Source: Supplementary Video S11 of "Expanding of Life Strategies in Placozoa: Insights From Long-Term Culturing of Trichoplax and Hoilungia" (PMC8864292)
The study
The authors keep four placozoan species (small, flat, ciliated marine animals that normally look like disks) in Petri dishes of artificial seawater for years, with algae or rice grains as food, and follow body shape, feeding, locomotion and reproduction under different food supplies and culture ages.

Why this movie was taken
It is one of several films documenting unusual body forms. It shows Trichoplax adhaerens (Grell strain, haplotype H1) with an elongated body and rounded structures that the authors call "spheres". Such forms were studied in cultures about 4-5 weeks old with depleting food; the exact age of this dish is not given. Single panel, light microscopy, no fluorescent marker or stain mentioned; colours are those of the specimen and its surroundings. The usual food was the green alga Tetraselmis marina, but the food in this dish is not stated. No clock or scale bar is visible in the frames seen, and frame interval and playback speed are not given.

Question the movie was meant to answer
What do the elongated animal and its spheres look like, how are they arranged, and what, if anything, changes or moves during the recording?

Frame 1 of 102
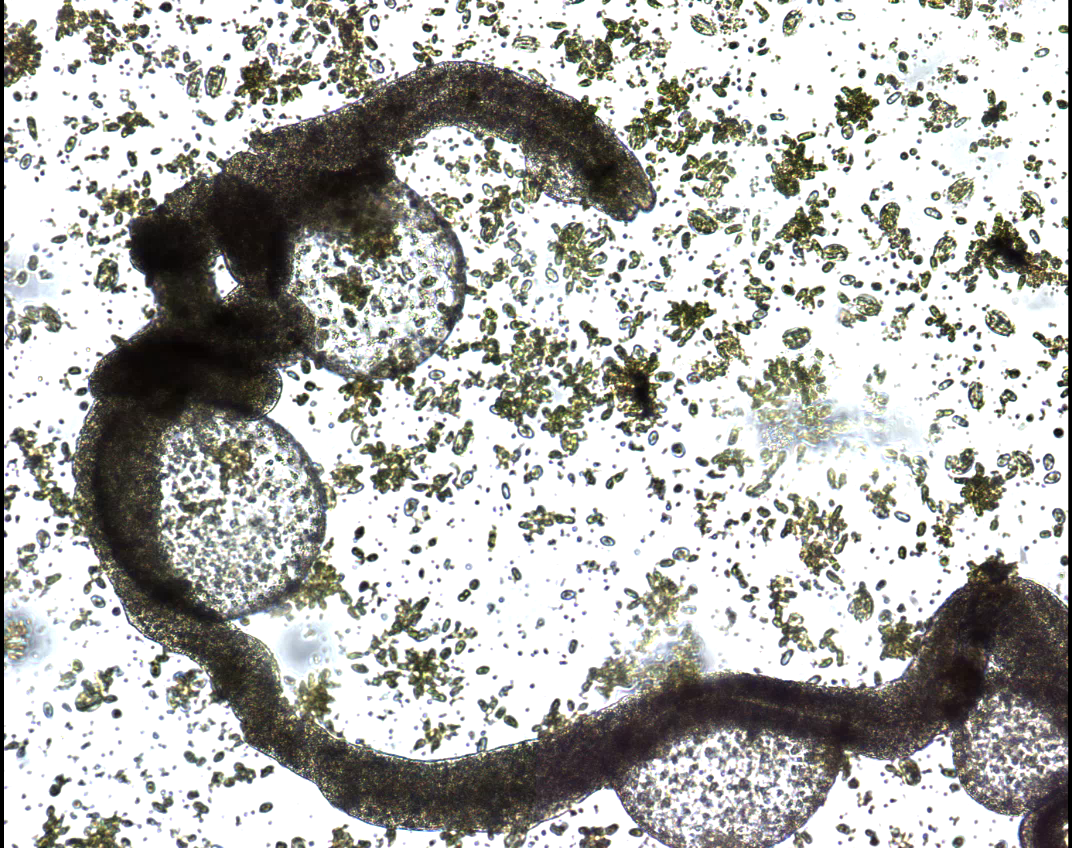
Trichoplax is an animal without muscles, neurons, mouth or gut. From other work, it is a thin sandwich: an upper epithelium, a middle layer of branching fiber cells, and a thicker ciliated lower epithelium. Cilia glide it over algae and stop when it feeds, while secretory cells called lipophils lyse the algae beneath it for the lower epithelium to absorb (PMC4558020). Epithelial contraction and secreted peptides help coordinate this flat, shape-shifting body.

Here the animal has abandoned the disk for a long, bent ribbon, with one tapered, slightly notched end in view and the other end probably outside the field. The ribbon blocks most of the light, as thick, pigmented or folded tissue would, and is darkest where it bends and overlaps itself. At least four translucent spheres sit against it, each with a sharply bounded wall, so they are probably fluid-filled and epithelium-lined. The two farthest from the free end are evenly speckled, perhaps by cells in the wall. The sphere nearest the free end shows sparser speckles and clumps resembling the algae outside, and the next one shows a smaller clump among dense speckles; the clumps are either enclosed or seen through the sphere.

Algae-like cells remain plentiful, though many look pale and possibly emptied, so starvation cannot be assumed. The recording can test whether ribbon and spheres move together, change shape or separate; one frame cannot show how the spheres formed.

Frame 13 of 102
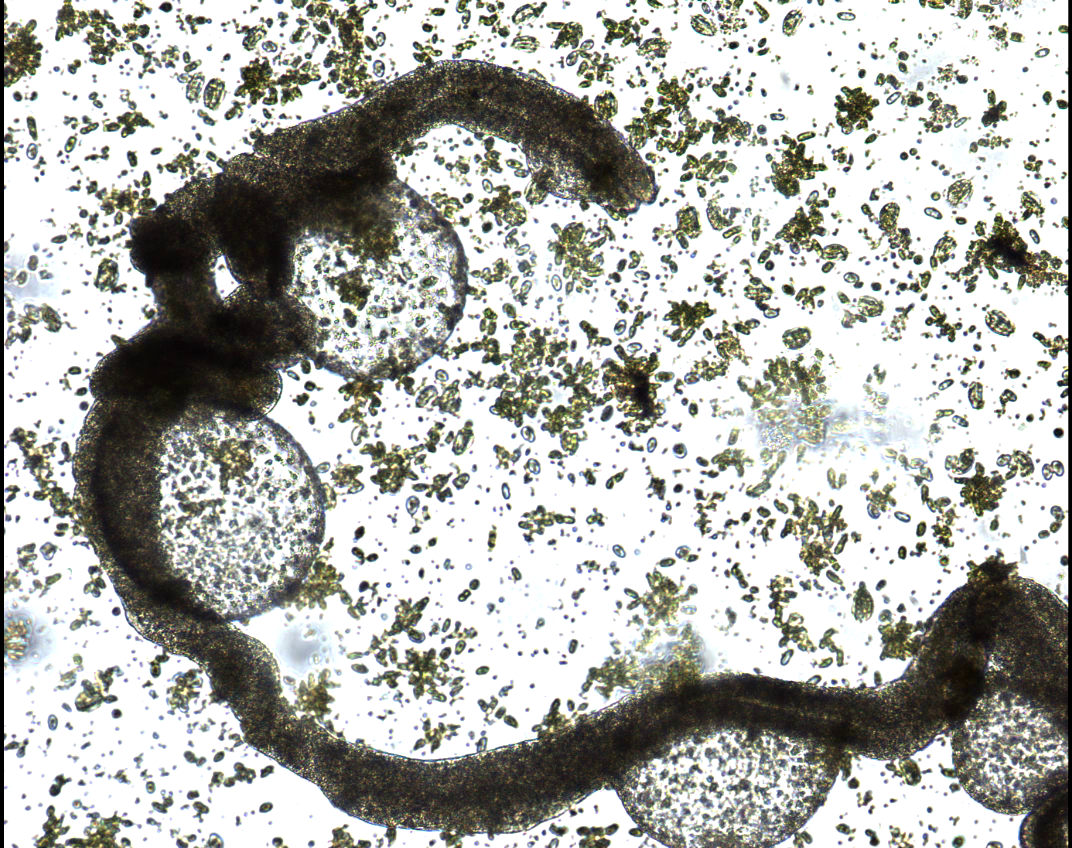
The free end is the most active part of the animal. The tip draws back and turns outward, its outer flank moving by a small fraction of the ribbon's width, and its notched margin becomes blunter, while the bends and overlaps behind it move far less. A local contraction of the epithelium could do this, as could cilia at the end pulling against an anchored body; the frames cannot separate the two. Either way, the animal is alive and adjusting its edge, not gliding as a whole.

Other organisms share the field. Ridged oval bodies, clearly larger than the algae, shift and turn beside the tip; one lies partly hidden by the thin inner margin and another comes to rest near the outer flank, while nearly all algae hold still. That fits self-propelled protists better than a current from the animal's cilia, which would carry small algae too.

The spheres keep their size and attachment, with no clear inflation or release. The clumps at the sphere nearest the free end also stay put, so whether they are enclosed remains open.

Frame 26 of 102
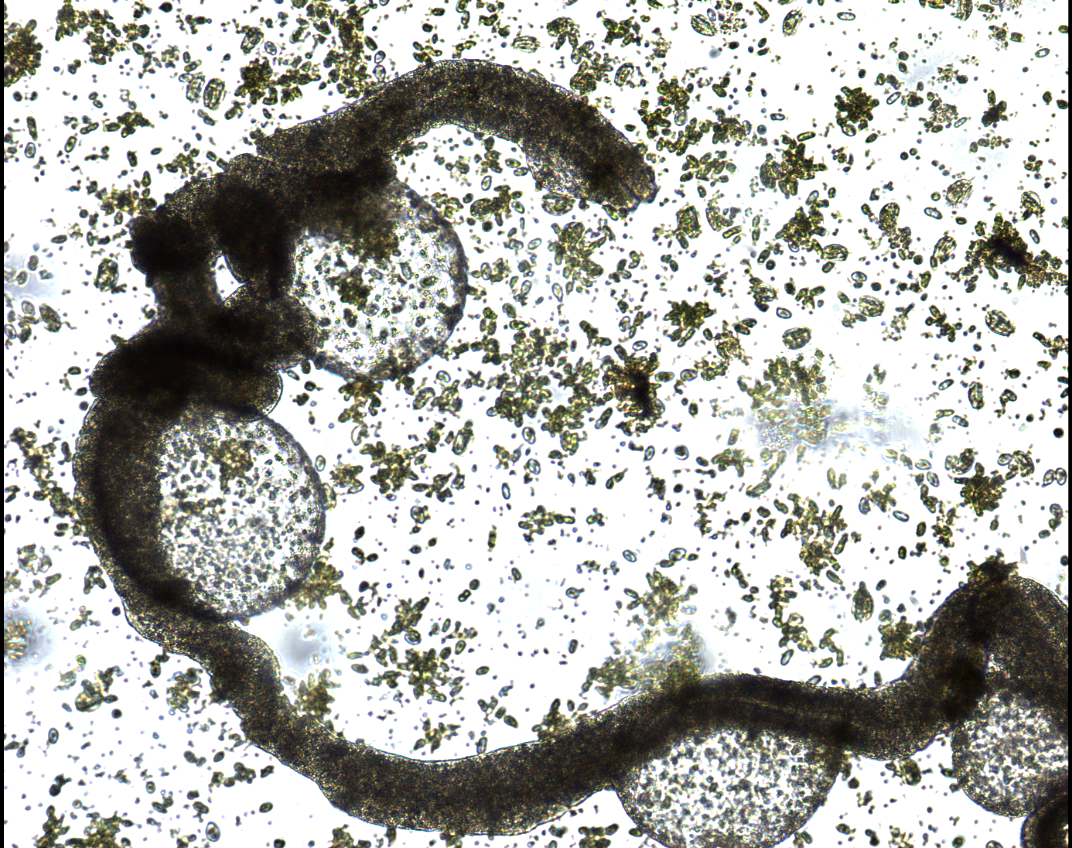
The animal mostly holds its position and shows a sharper lengthwise crease at the tip, leading back from the notch, with almost no change in reach. Creasing without a change in length fits mild local contraction of the epithelium or a slight curl of the margin. Whether fiber cells contribute is unsettled even in other work (PMC8639732). The lighter inner margin still suggests that the ribbon is partly a folded or rolled sheet rather than a solid cord.

Much of the change along this end comes from visitors. The ridged oval at the inner margin swims off abruptly, slips partly behind the margin and comes out alongside it, so the margin only seems to be redrawn. Late in the interval a second oval leaves the algae near the outer flank and slides partly out of sight there, darkening the tissue, probably by passing beneath it. Nothing shows algae being lysed or absorbed.

A motile oval also shows through the first sphere, creeping toward the clump there, so the sphere is clear enough to see other organisms through it. The spheres themselves neither swell, shrink nor detach.

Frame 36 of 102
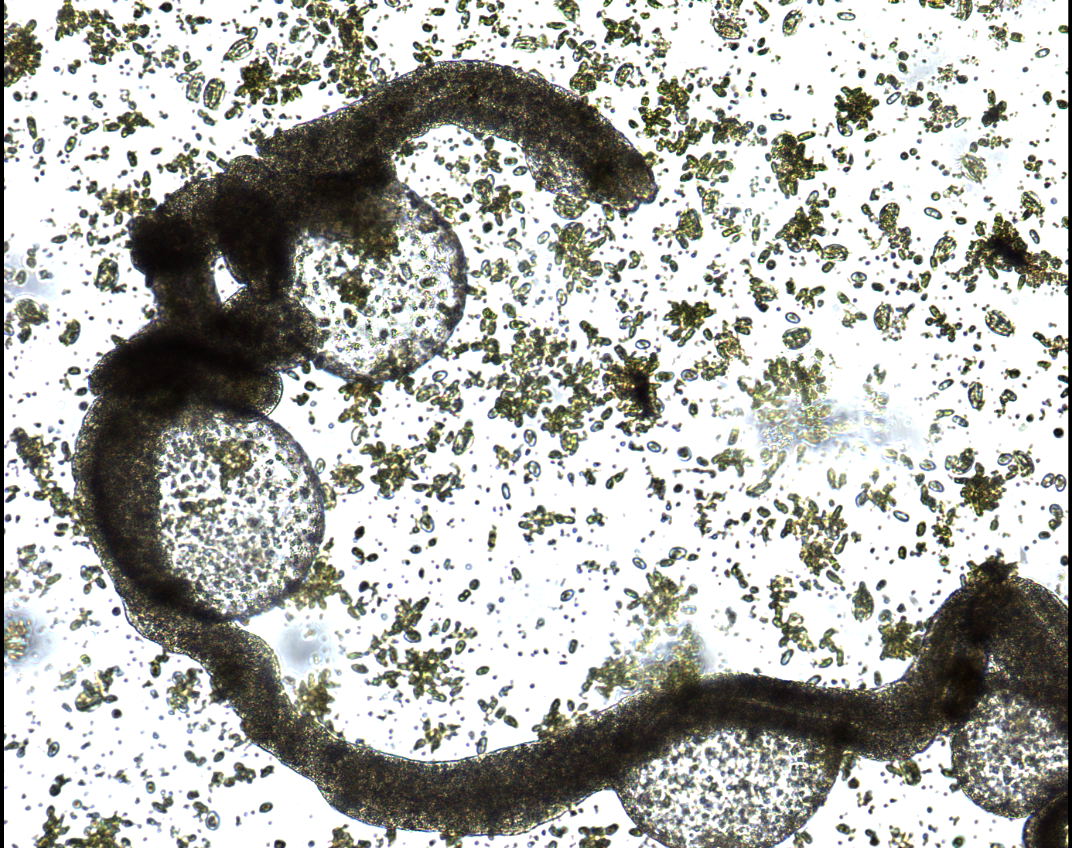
The animal is nearly still. The lengthwise crease at the tip fades, while the shallow notch remains and the reach hardly changes, as expected if a mild contraction or curl relaxes. The thin inner margin, the bends behind it and the overlaps stay close to their positions.

The clearest movement belongs to other organisms. The oval that had slipped behind the outer flank comes back out, rests there, then slides partly out of sight again at the end, so the dense patch at that edge is probably the protist overlapped by the ribbon and not tissue gathering into the tip. Another stays close beside the inner margin, and others creep and turn among the algae, some well away from the animal, while the small algae around them stay still. With granular contents and ridges, they are probably motile protists, perhaps ciliates, grazing the same food. The ribbon's edge lets them pass, so it is probably not sealed to the dish there.

The spheres again keep their size, attachment and coarse contents, with no release or inflation.

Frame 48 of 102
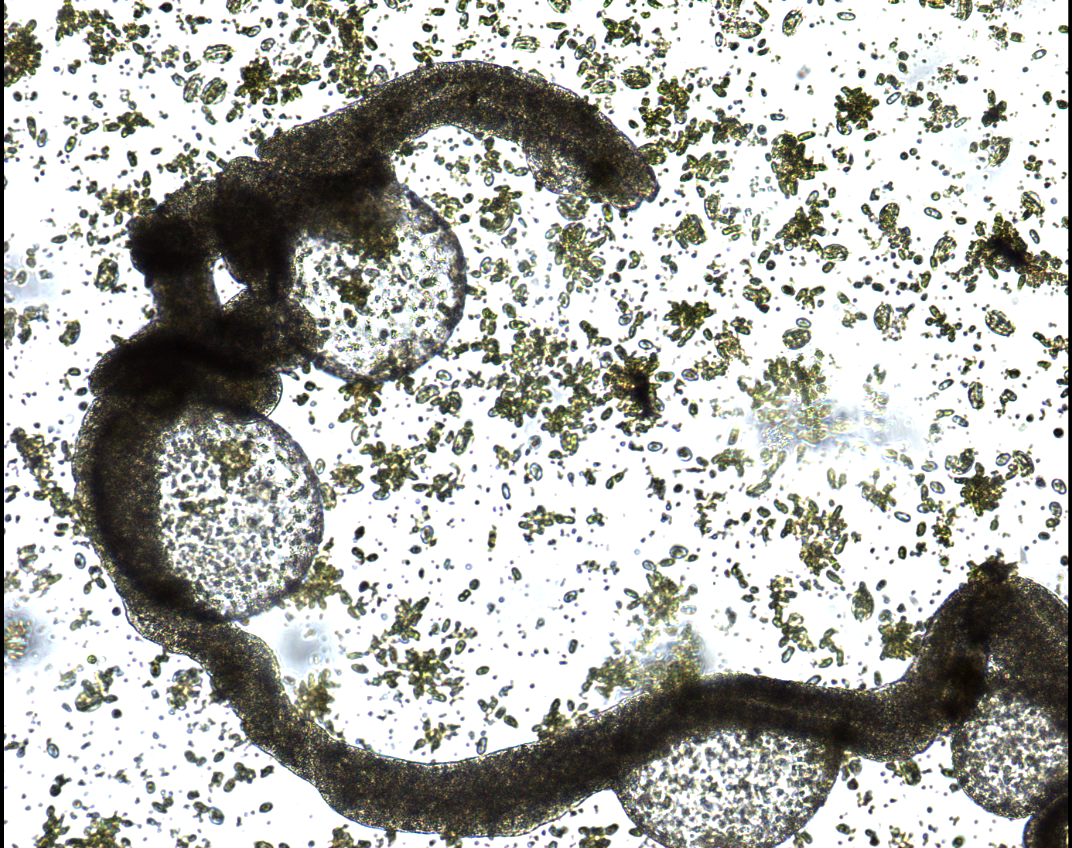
The animal is holding its shape. The free end stays in place, and its dense edge lightens as the protist overlapped there backs out and lies against the outer flank. The inner margin and overlaps hardly shift, while the far lower bend edges outward very slightly. The earlier outward turn of the tip therefore does not yet continue into unfolding or gliding away. A living sheet of tissue keeping such a bent form probably relies on steady tension in its epithelia, with adhesion to the dish perhaps helping, but neither is visible here.

All the spheres keep their contact with the ribbon. The speckles of the second sphere keep their positions, so its contents are not visibly mixing; a pale, blurred body seen across it late in the interval is probably something passing above or below.

The large oval cells remain the most mobile, with one now in the gap between the free end and the first sphere. Most algae around them stay still, which again favours self-propelled protists over a broad current from the animal.

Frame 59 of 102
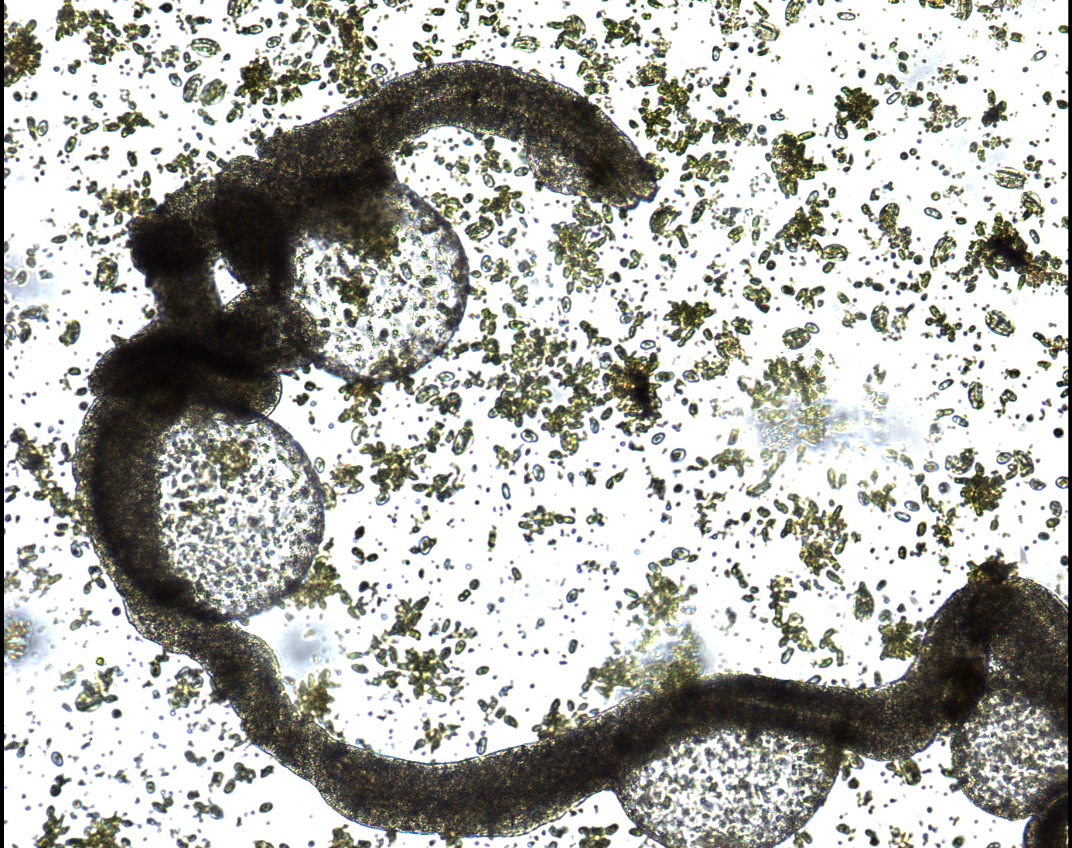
The animal's free end shows faint lengthwise creases again, while its reach and thin inner margin stay almost the same. A light contraction of the epithelium could crease the sheet, as could a change in how the margin curls, and the return of the creases suggests that this state is reversible.

The larger change at the tip is not the animal's own. The oval protist resting on the outer flank pushes in at the corner and becomes partly hidden, leaving a dark patch where it and the ribbon overlap. It is probably working its way beneath the edge, and the animal shows no clear withdrawal from it. Just beyond the tip, another large oval turns and shifts toward the animal late in the interval, while many nearby algae barely move.

Behind this end, the folded ribbon does not open, though the gap within the fold is wider than at the start. The first sphere's wall has begun a very slight outward shift, while the coarse clumps seen in it remain in place. Nothing suggests fluid is being pumped in or a sphere is being released.

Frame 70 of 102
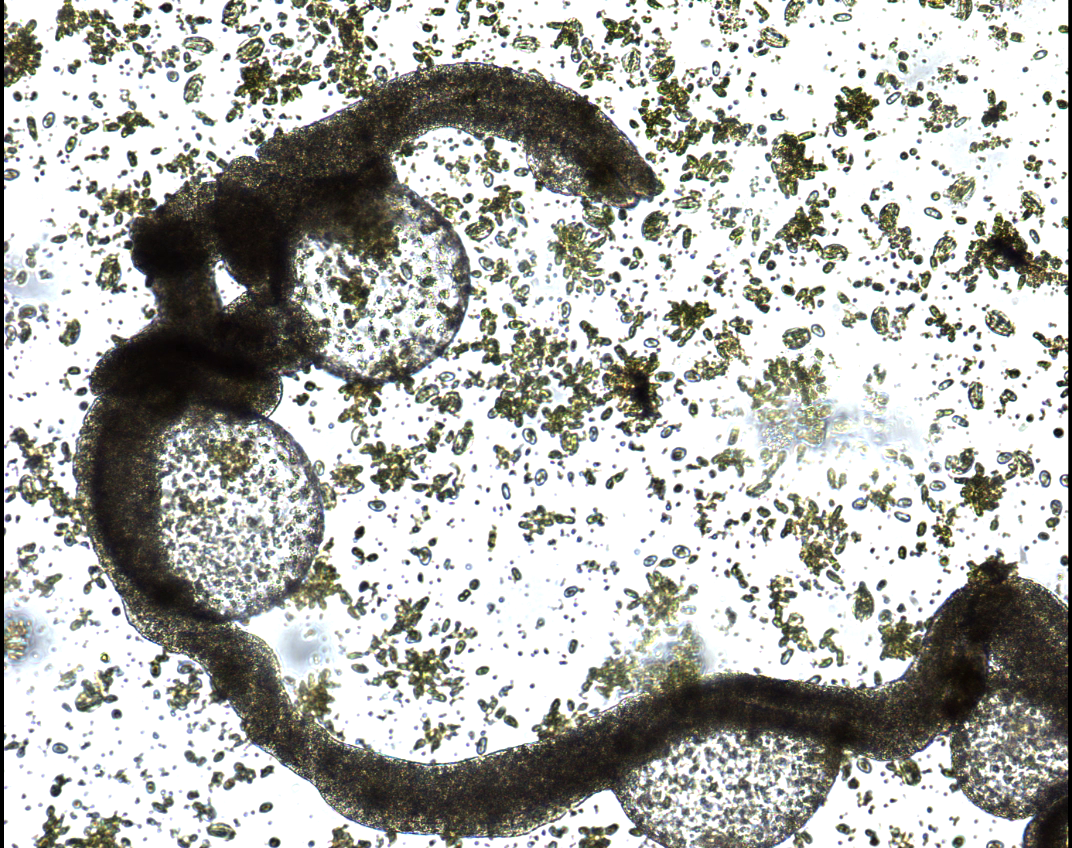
A protist is passing under or over the animal's tip. The dark patch at the outer corner creeps along the margin toward the very end, and then a ragged, translucent point pokes out beyond the edge. This is probably the front of the oval cell that had pushed in at that corner, not an outgrowth of the animal, because the patch and the point move together and match its size. The notch and creases in the animal's own margin persist behind it, and the end keeps its reach. The tissue does not visibly recoil, so the visitor provokes no strong contraction.

The folds hold their arrangement, with only a slow inward shift of the outer contour beside the first sphere, and that sphere edges outward with it without changing size.

Around the animal, one large oval has moved close to the ribbon's end and then nearly stops, turning slightly, while the algae along its path stay put. Another, just below the tip, turns to show a rounder profile, and a third arrives off the outer corner. Such stop-and-go movement, with ridges along the body, suggests surface-crawling ciliates, perhaps of the *Euplotes* type.

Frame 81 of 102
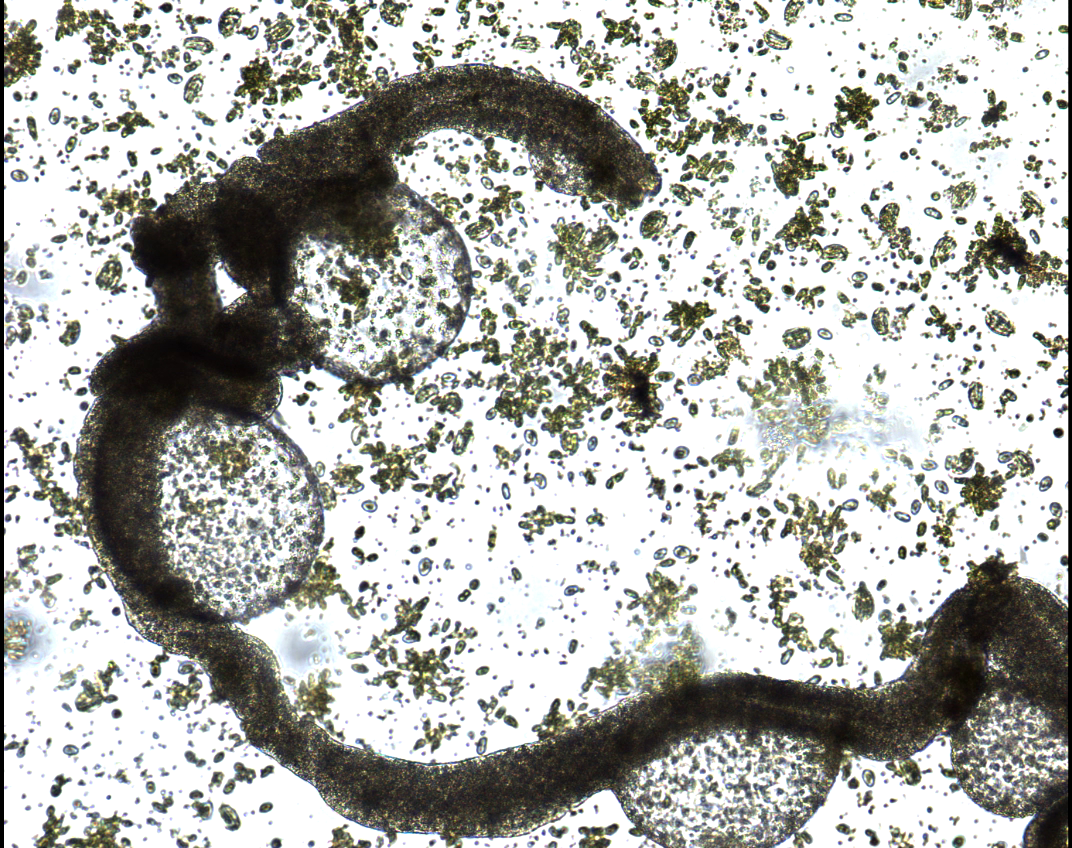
The protist at the tip goes fully out of sight, and the animal's end becomes blunt again. The ragged point vanishes at once, and a round, dark patch then travels inward across the tip and on to its inner lobe, where it bulges the outline with a fuzzy edge. The point and bulge therefore probably belong to a visitor crawling beneath the sheet and not to contraction of the animal's margin.

The animal's own movement is slower: the whole end starts to swing outward, its outer flank advancing and its inner edge following. The outer contour beside the first sphere moves the opposite way, and that sphere shifts slightly outward. This looks like a slow turning of the end arm about the fold, driven by cilia, contraction or both, without unfolding.

Another large oval cell brushes the underside of the tip, then moves away to the nearby algal cluster and stays against it. The oval cell off the tip hardly moves, as do most algae, so the traveller is moving itself. The animal shows no clear response to either contact. The spheres remain attached, with no convincing change in volume.

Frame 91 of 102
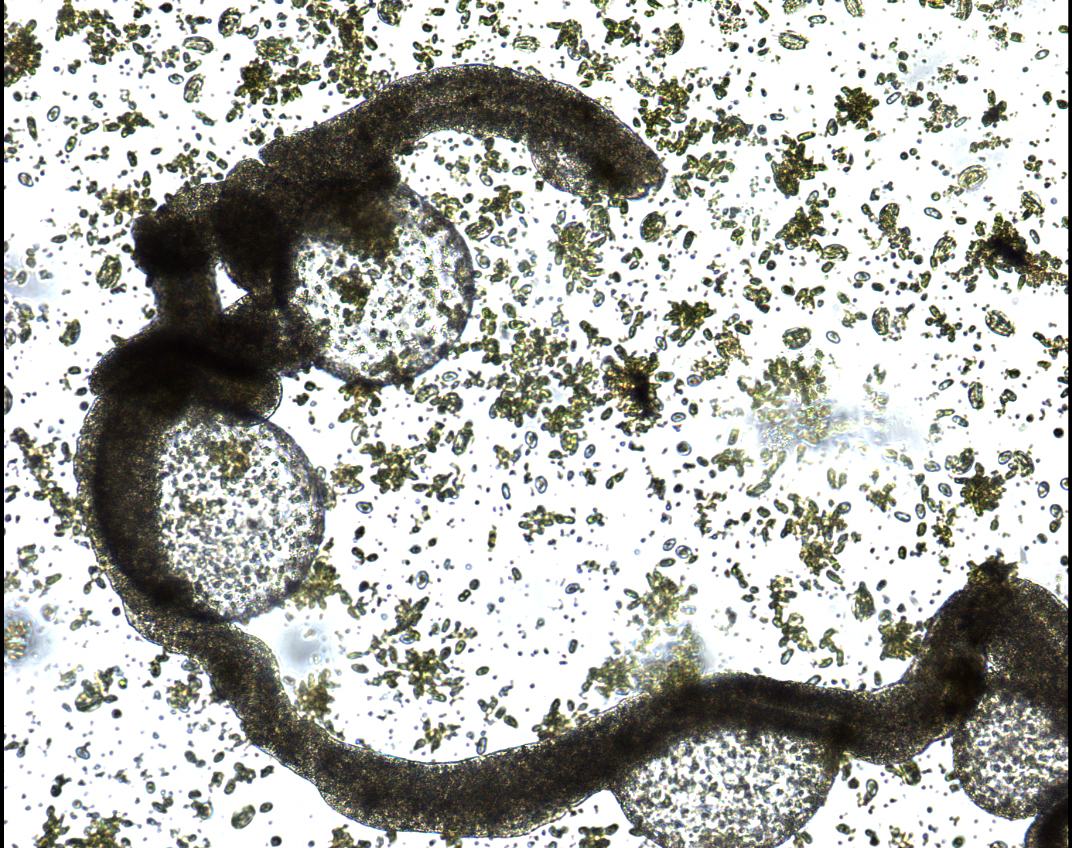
The animal continues to swing its end outward. The outer flank and corner advance and the inner margin follows, so the whole arm is turning and its edge is not simply flattening. Ciliary traction, contraction along the outer side, or both could drive it. The folds stay overlapped, but they and the first sphere are drawn along: the sphere's wall moves outward more than in any earlier interval, without growing.

The fuzzy bulge on the inner lobe disappears within a frame, and a round, dark patch appears deeper under the tip, then merges with the dense area there. The protist has probably moved farther beneath the sheet, and it is not seen to leave. The denser look of the end is therefore partly the visitor.

The other spheres stay attached with steady contents. A faint, pale body slides along the outer wall of the second sphere, partly overlapping it; it is more likely a passing protist than material leaving the sphere, since the wall stays intact. One large oval works at the algal cluster below the tip, then moves up between cluster and tip, while the one beside the tip remains nearly in place.

